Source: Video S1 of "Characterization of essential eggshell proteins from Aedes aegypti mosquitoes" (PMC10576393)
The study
The authors inject adult female Aedes aegypti mosquitoes with double-stranded RNA (dsRNA) to knock down candidate eggshell genes by RNA interference, give them a blood meal (4 days after injection in the standard protocol), and examine the eggs they lay: number, melanization (formation of dark pigment in the eggshell) and viability.

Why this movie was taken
To follow the melanization process in eggs laid by females given different dsRNAs. Top left: dsRNA against firefly luciferase (Fluc, control). Top right: Closca. Bottom left: Nasrat. Bottom right: Nudel. In Drosophila, Closca and Nasrat are structural proteins that associate with the serine protease Nudel between eggshell and oocyte membrane. Colour time-lapse photographs (Canon EOS 700D) of whole eggs on oviposition paper, which was wetted periodically to prevent drying. No fluorescent marker; colours are natural. Each panel has its own clock (hours, minutes), starting at 00H 10M; the clocks do not read the same at the end, so compare panels by clock. No scale bar.

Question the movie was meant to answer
How does the appearance of the eggs change over the hours filmed, and does it differ between the four treatments?

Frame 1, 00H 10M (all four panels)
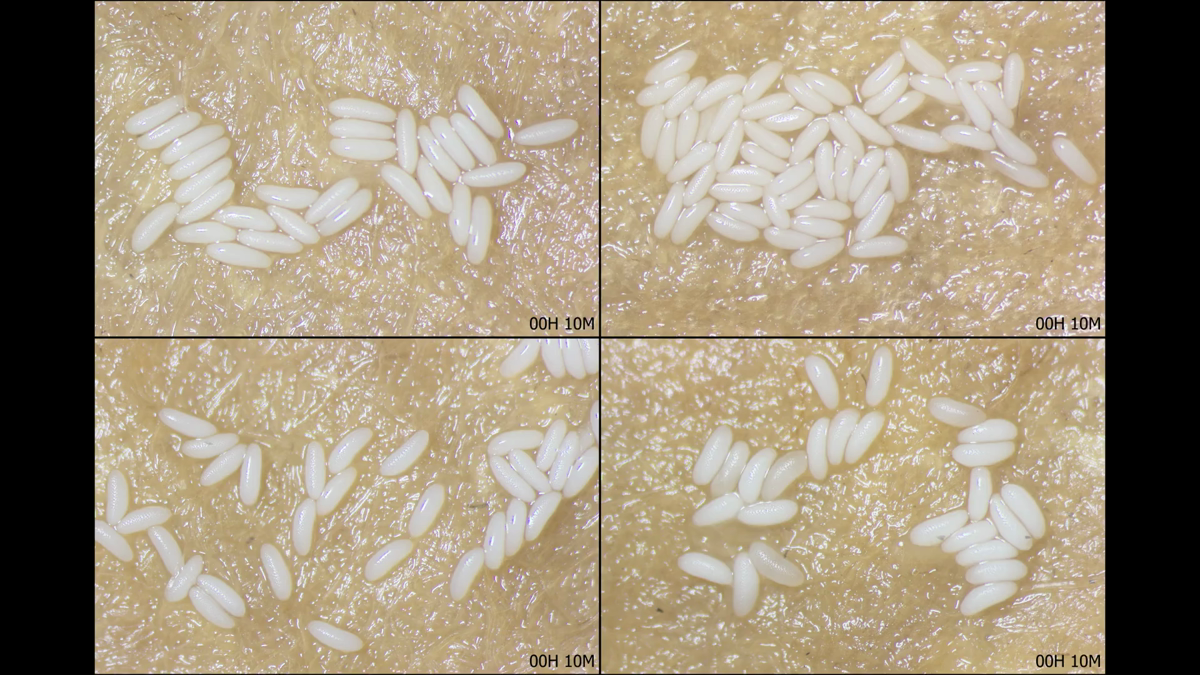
Each object is a freshly laid Aedes egg: an oocyte packed with yolk inside a shell made by its mother. Ovarian follicle cells secrete most of that shell after the blood meal, as an inner vitelline envelope, an endochorion and an outer exochorion, so dsRNA given to the female can change the shell around every egg she lays. From other work, mosquito eggs are laid unpigmented and normally darken within a few hours, as phenoloxidase and related enzymes in the endochorion oxidise tyrosine-derived phenols to quinones that polymerise into melanin and help harden the shell. The experiment asks whether Closca, Nasrat and Nudel are needed for that. If they work together as in Drosophila, perhaps anchoring or activating a protease at the oocyte surface, their losses could look alike.

At 10 minutes melanization has not visibly begun: control and knockdown eggs are all pale. All three knockdowns therefore still allow formation and laying of elongated eggs with grossly normal shape, many lying side by side. Several Nudel eggs, and less clearly some Nasrat eggs, look more translucent than their neighbours. That might reflect an altered shell or contents, but wetness or lighting could also explain it. Pigmentation cannot yet separate the treatments.

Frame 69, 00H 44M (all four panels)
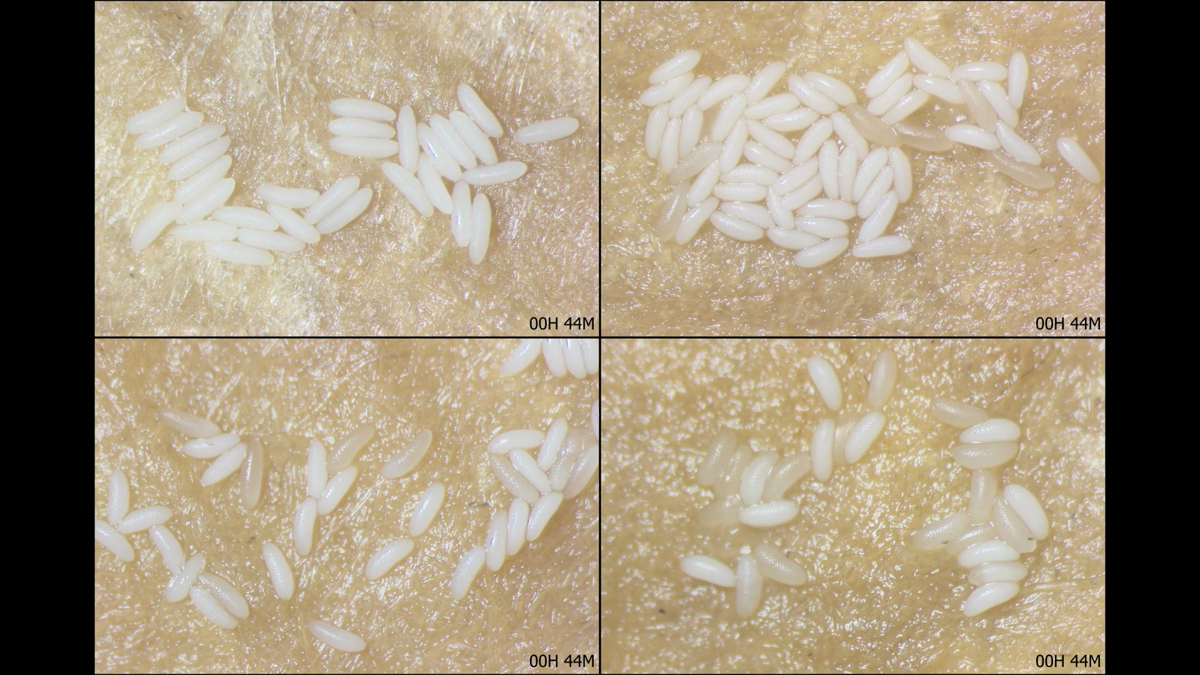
The knockdown eggs are losing their opacity one by one, while control eggs stay solid white, so the first difference between treatments is in egg integrity rather than pigment. Many Nudel eggs are now translucent, one cluster having begun to fade by about 22 minutes. Several Nasrat eggs and a minority of Closca eggs have followed. Affected eggs lie against opaque neighbours on the same paper, which weakens the earlier wetness or lighting explanation.

Fresh eggs probably look white because yolk and shell scatter light. Fading could mean that a leaky shell lets fluid move in or out, dispersing or dissolving the yolk; the movie cannot show which. In Drosophila, losing these proteins leaves the vitelline envelope poorly cross-linked and permeable, so a similar defect is plausible here. Egg-to-egg timing might reflect uneven knockdown or age at laying. No egg has clearly darkened, control included, so melanization still cannot be compared.

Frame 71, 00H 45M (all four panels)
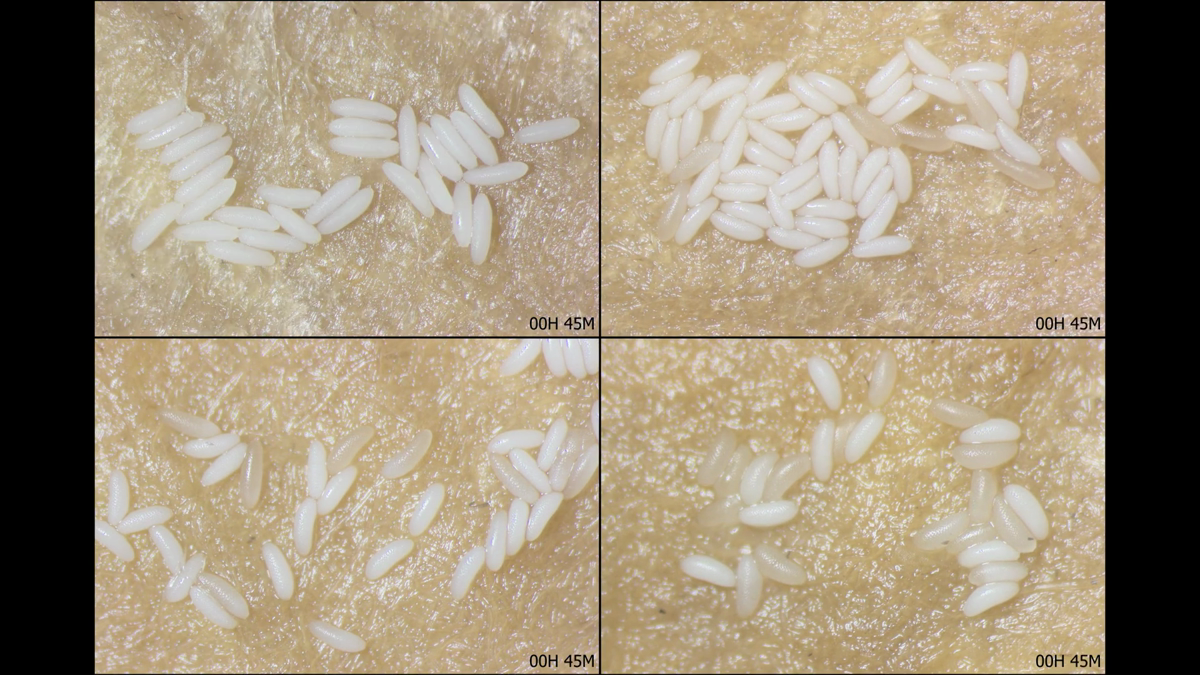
The eggs did not visibly change over this one minute, in either opacity or pigment. The control eggs look very slightly greyer, but the paper around them shifts in the same way, so this is a lighting change and not the start of melanization.

The same Closca, Nasrat and Nudel eggs remain translucent, and none of their opaque neighbours has clearly joined them. Loss of opacity is therefore not a sudden collapse spreading through a clutch; each egg probably changes over minutes, at its own time. That would fit slow movement of fluid through a faulty shell, but one minute is too short to test it. The translucent eggs also keep their elongated outline, so whatever has altered their shell or contents has not yet made them collapse.

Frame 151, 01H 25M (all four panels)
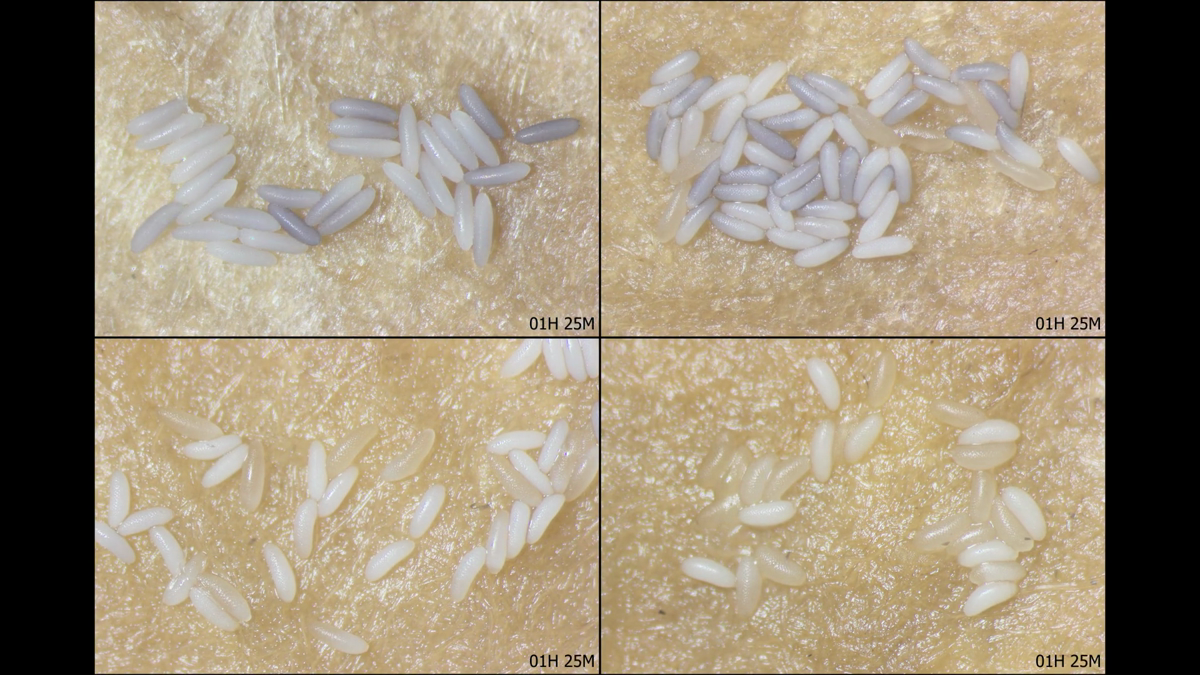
Melanization has begun in control and Closca eggs but not clearly in Nasrat or Nudel eggs, so pigment now separates the treatments. The first control and Closca eggs turn faintly grey at about 1 h 5 to 1 h 12 min and keep deepening; by 1 h 25 min every control egg sampled, and nearly every still-opaque Closca egg, is at least slightly darker than at 55 min. Control eggs mostly darken evenly along their length, each on its own schedule beside paler neighbours, so the reaction probably runs independently in each shell, as phenoloxidase products build up in the endochorion over white yolk. Differences in laying time could explain the staggered starts.

Many Closca eggs already darken unevenly, one end or flank ahead of the rest, which suggests a defect in how pigment forms along the shell even though they start on time. The translucent Closca eggs stay unpigmented. Pigmentation therefore tracks egg integrity, perhaps because knockdown varies between eggs or because a faulty shell loses enzyme or substrate.

Opaque Nasrat and Nudel eggs remain white, apart from a possible grey egg at the edge of the Nasrat view, and at least one more Nudel egg has faded. Delay and failure cannot yet be told apart.

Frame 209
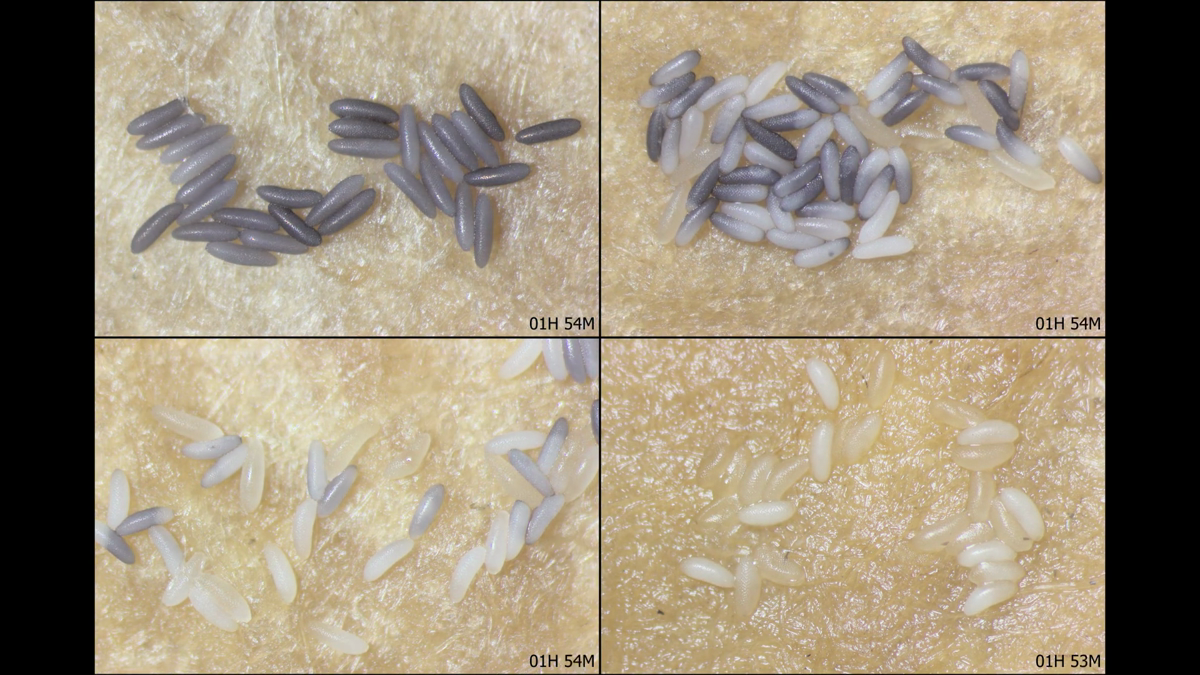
Melanization is now well under way in every control egg, and their shells are deepening to dark grey fairly evenly, so the paler ones at 1 h 25 min were only later. Nasrat eggs do melanize too: several opaque ones turn grey from about 1 h 32 to 1 h 40 min, roughly half an hour behind the first control eggs. Later laying or slower chemistry could explain the lag.

Many Closca and some Nasrat eggs darken unevenly, often with one end ahead of a pale remainder, and small dark dots have appeared on the pale flanks of a few Closca eggs. Phenoloxidase or its substrates may be patchily retained or activated in a weakened shell. Some Closca eggs stay white, and translucent eggs in both groups remain unpigmented.

Nudel eggs show no pigment at 1 h 53 min, even those still opaque, while at least one more has faded. Visible loss of opacity therefore cannot be the only reason they lack pigment, though a longer delay remains possible. Some translucent eggs are now also buckling: one Nasrat egg has dented inward along one side since about 1 h 30 min, and a few Nudel eggs are creasing or flattening. Their shells no longer hold shape, probably because they are losing fluid.

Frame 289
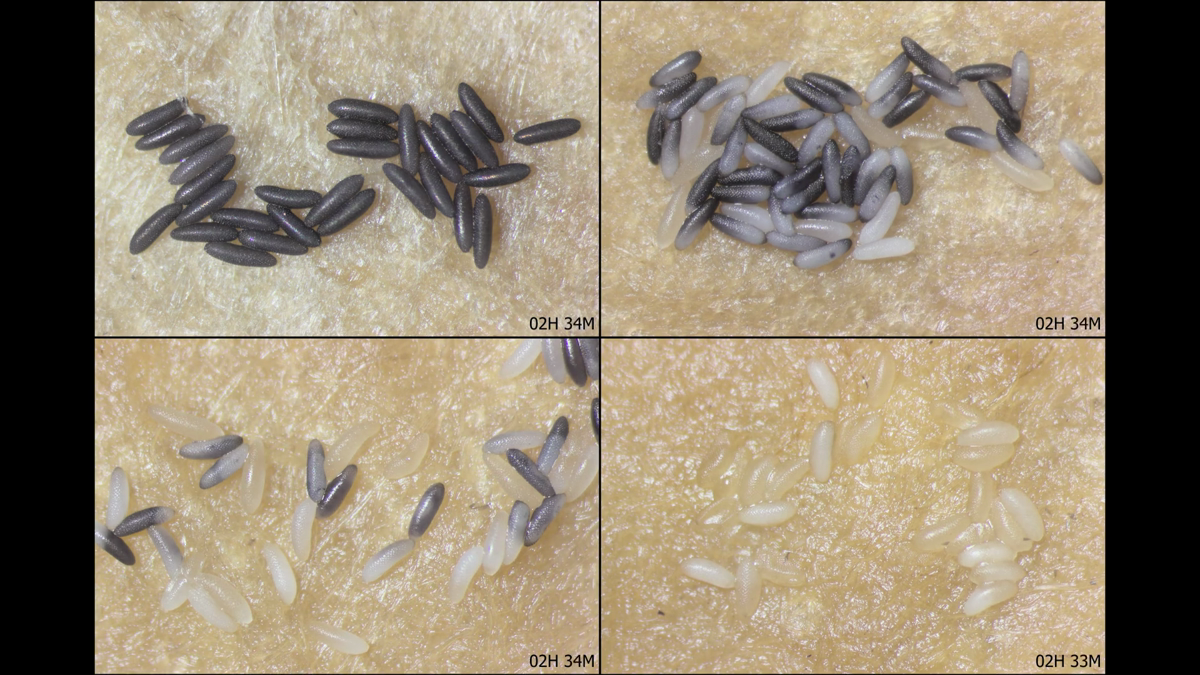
Control eggs are converging on a uniform, nearly black shell. The early ones change little after about 2 h 20 min while the palest stack catches up, as expected if melanin approaches the same endpoint from staggered starts.

Closca and Nasrat eggs keep melanizing, but at different rates within one shell. Most of the opaque Nasrat eggs now show grey, and the leading regions in both groups deepen, some nearly to control darkness. Most lagging ends darken as well, almost as fast as the leading ends, so many two-toned eggs still reflect a late or slow region rather than a dead one. Patchy loss of phenoloxidase or its substrates through a weakened shell could slow the reaction locally. A few wholly white eggs and the translucent eggs in both groups still lack visible pigment.

The first Nudel egg starts to melanize: a still-opaque egg turns faintly grey at one end from about 2 h 25 min, more than an hour after the first control eggs. Nudel knockdown therefore does not abolish the chemistry in every egg, though late laying or weak knockdown could explain this one. The other Nudel eggs remain unpigmented, several more are becoming translucent, and one that was creased at 1 h 53 min has now folded in on itself, so integrity is still deteriorating.

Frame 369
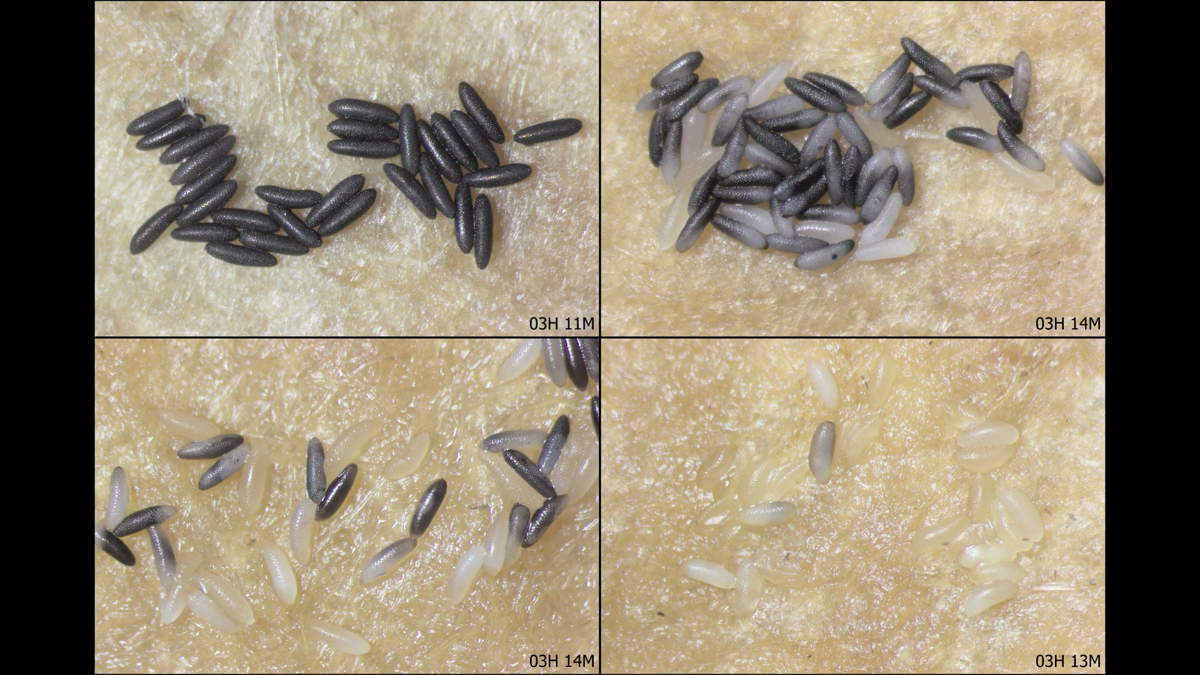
Two Nudel eggs are now clearly melanizing, so phenoloxidase chemistry is strongly delayed but not completely blocked in this clutch. The first, faintly grey at one end before this interval, greys along most of its length by 3 h 13 min. A second, also still opaque, begins at one end from about 2 h 50 min and is already grey there and white at the other end. They start about an hour and a quarter or more after the first control eggs. Late laying or incomplete knockdown could explain these exceptions. The other Nudel eggs remain unpigmented, and many are barely distinguishable from the paper, so loss of integrity still dominates this clutch.

Control eggs are uniformly near black and deepen only slightly, suggesting that melanin formation is close to completion. Nasrat eggs are still darkening substantially, in their pale ends as well as their grey regions, and Closca eggs continue more slowly. This catching up shows that slow melanization explains part of the two-toned pattern. A few wholly white eggs and some pale ends persist, where active enzyme or substrate may be scarce, though very slow chemistry remains possible.

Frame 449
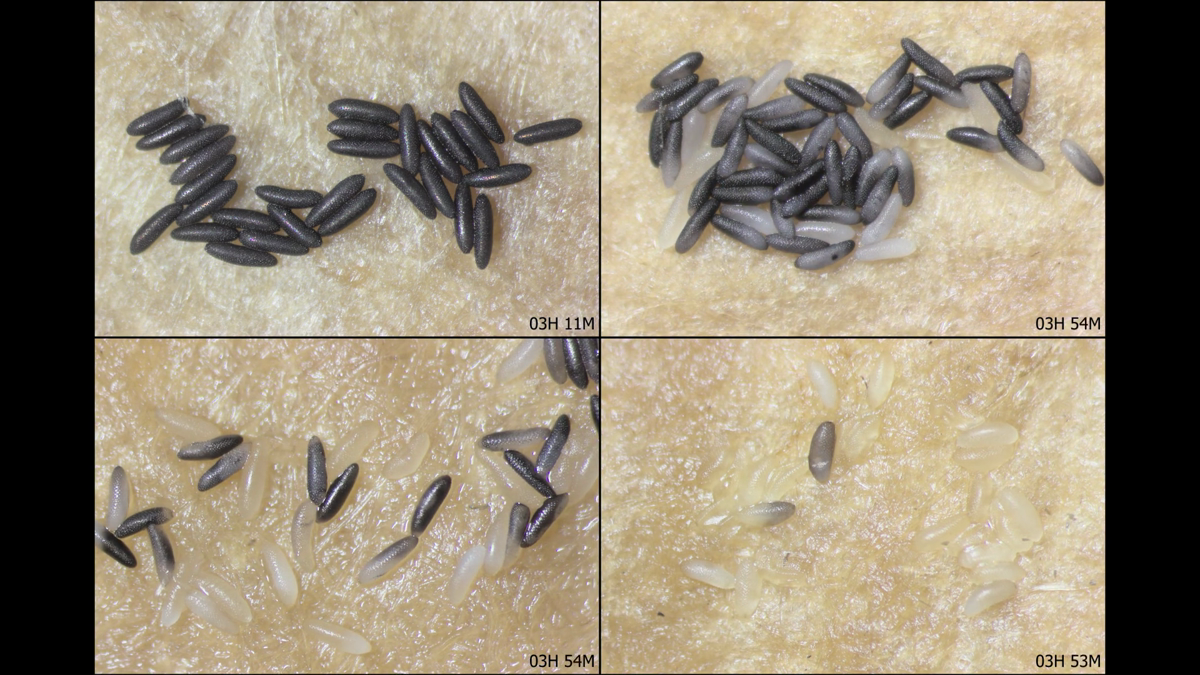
The second Nudel egg has become strongly two-toned: its leading end darkens further while the other stays pale and becomes more translucent. This resembles the two-toned Closca and Nasrat eggs, so all three knockdowns can leave phenoloxidase chemistry running unequally within one shell, consistent with a shared defect. The first Nudel egg has deepened to brownish grey, but almost an hour and a half after its onset it is still paler than early control eggs were at a similar stage, so its melanin forms more slowly or in smaller amounts. A crease has appeared near its paler end, while the paper around it has turned paler, probably as it dried, so the egg may be losing water. By 3 h 53 min a third Nudel egg, at the clutch edge, is faintly greying at one end.

Nasrat eggs continue to darken moderately, pale ends included, and a number of two-toned Closca eggs become more uniform as their pale ends fill in. The wholly pale eggs and some pale ends persist, and some of these, including one in mid-Nasrat view, look more translucent, so shell integrity may still be declining where pigment is missing. The control clock is stopped at 3 h 11 min, so that panel adds no new evidence.

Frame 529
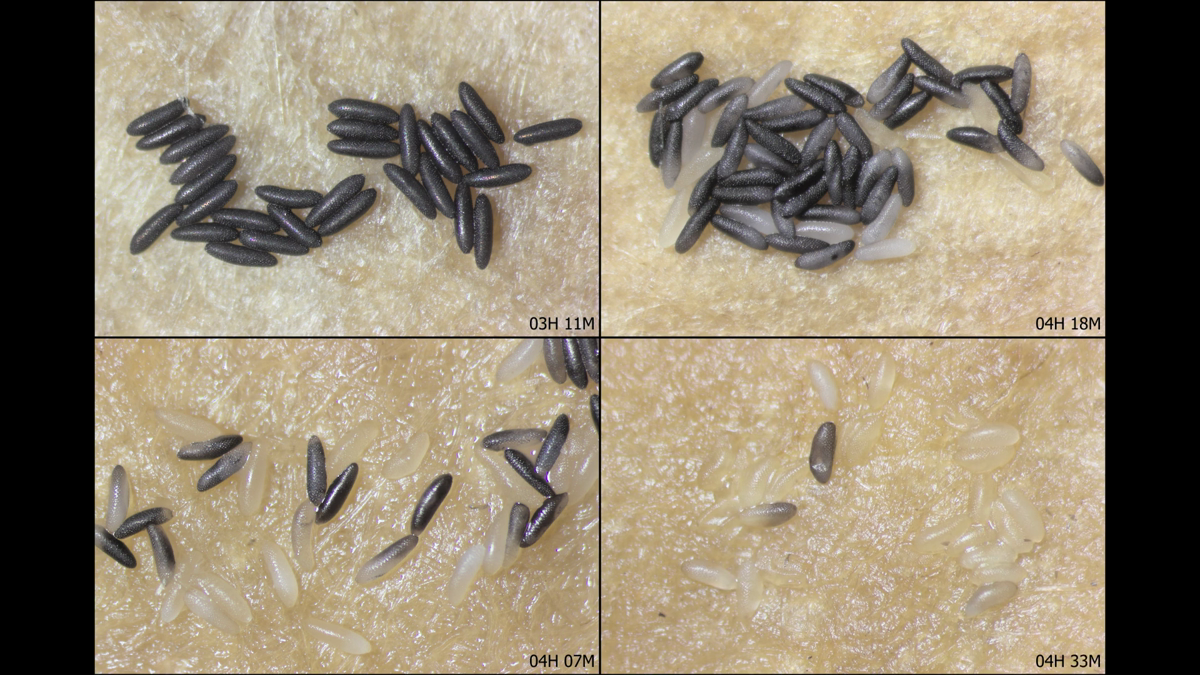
Melanization is approaching a plateau in the Closca and Nasrat clutches. Their eggs change little before their clocks stop at 4 h 18 min and 4 h 07 min; a few more Closca pale ends fill in, but some pale ends and wholly pale eggs remain. The control clock stopped at 3 h 11 min, when its eggs were already uniformly near black. Parts of knockdown shells may lack active phenoloxidase or substrate, though the movie cannot exclude very slow darkening later.

The Nudel clutch, followed to 4 h 33 min, is still producing pigment very late. The first pigmented egg deepens to dark brown-grey, the second darkens further at one end only, and the edge egg is now plainly grey along much of its length, although it stays much paler than the other two. A fourth, below the two-toned egg, shows a faint grey end. The edge egg loses opacity as it greys, so a shell can start to melanize and still fail as a barrier. The dent in the darkest egg sharpens, probably through loss of fluid. That need not be a knockdown effect, because in other work even normally melanized Aedes eggs shrink if they dry out before the serosal cuticle forms (PMC5679640). The rest stay unpigmented and become more translucent, so integrity is still declining.

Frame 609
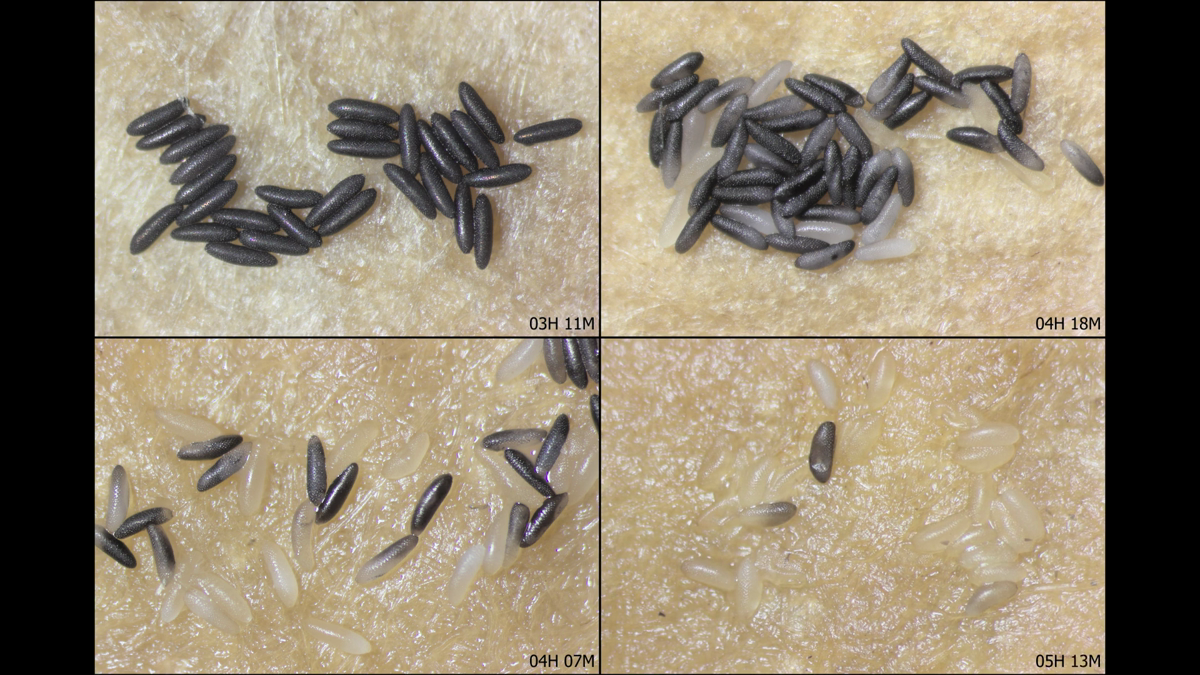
Only the Nudel clutch is still being followed, to 5 h 13 min, and its melanin output has nearly stopped: no further egg starts to pigment. The first pigmented egg darkens slightly more, so some phenoloxidase chemistry continues almost three hours after its onset. The second keeps its sharp contrast between grey and pale ends, and this boundary has now held for over an hour, which favours a lasting local lack of active enzyme or substrate in that egg. The edge egg behaves differently: its trailing end has caught up, leaving it weakly grey along its whole length. The fourth egg, below the two-toned one, keeps only a faint grey end.

Integrity is still declining gradually. The dent in the darkest egg persists. The last whitish eggs, including the fourth pigmenting one, become more translucent. Many translucent eggs keep an elongated outline, so the shell can fail as a barrier without collapsing outright, but several others lie folded or flattened, having lost their shape earlier.

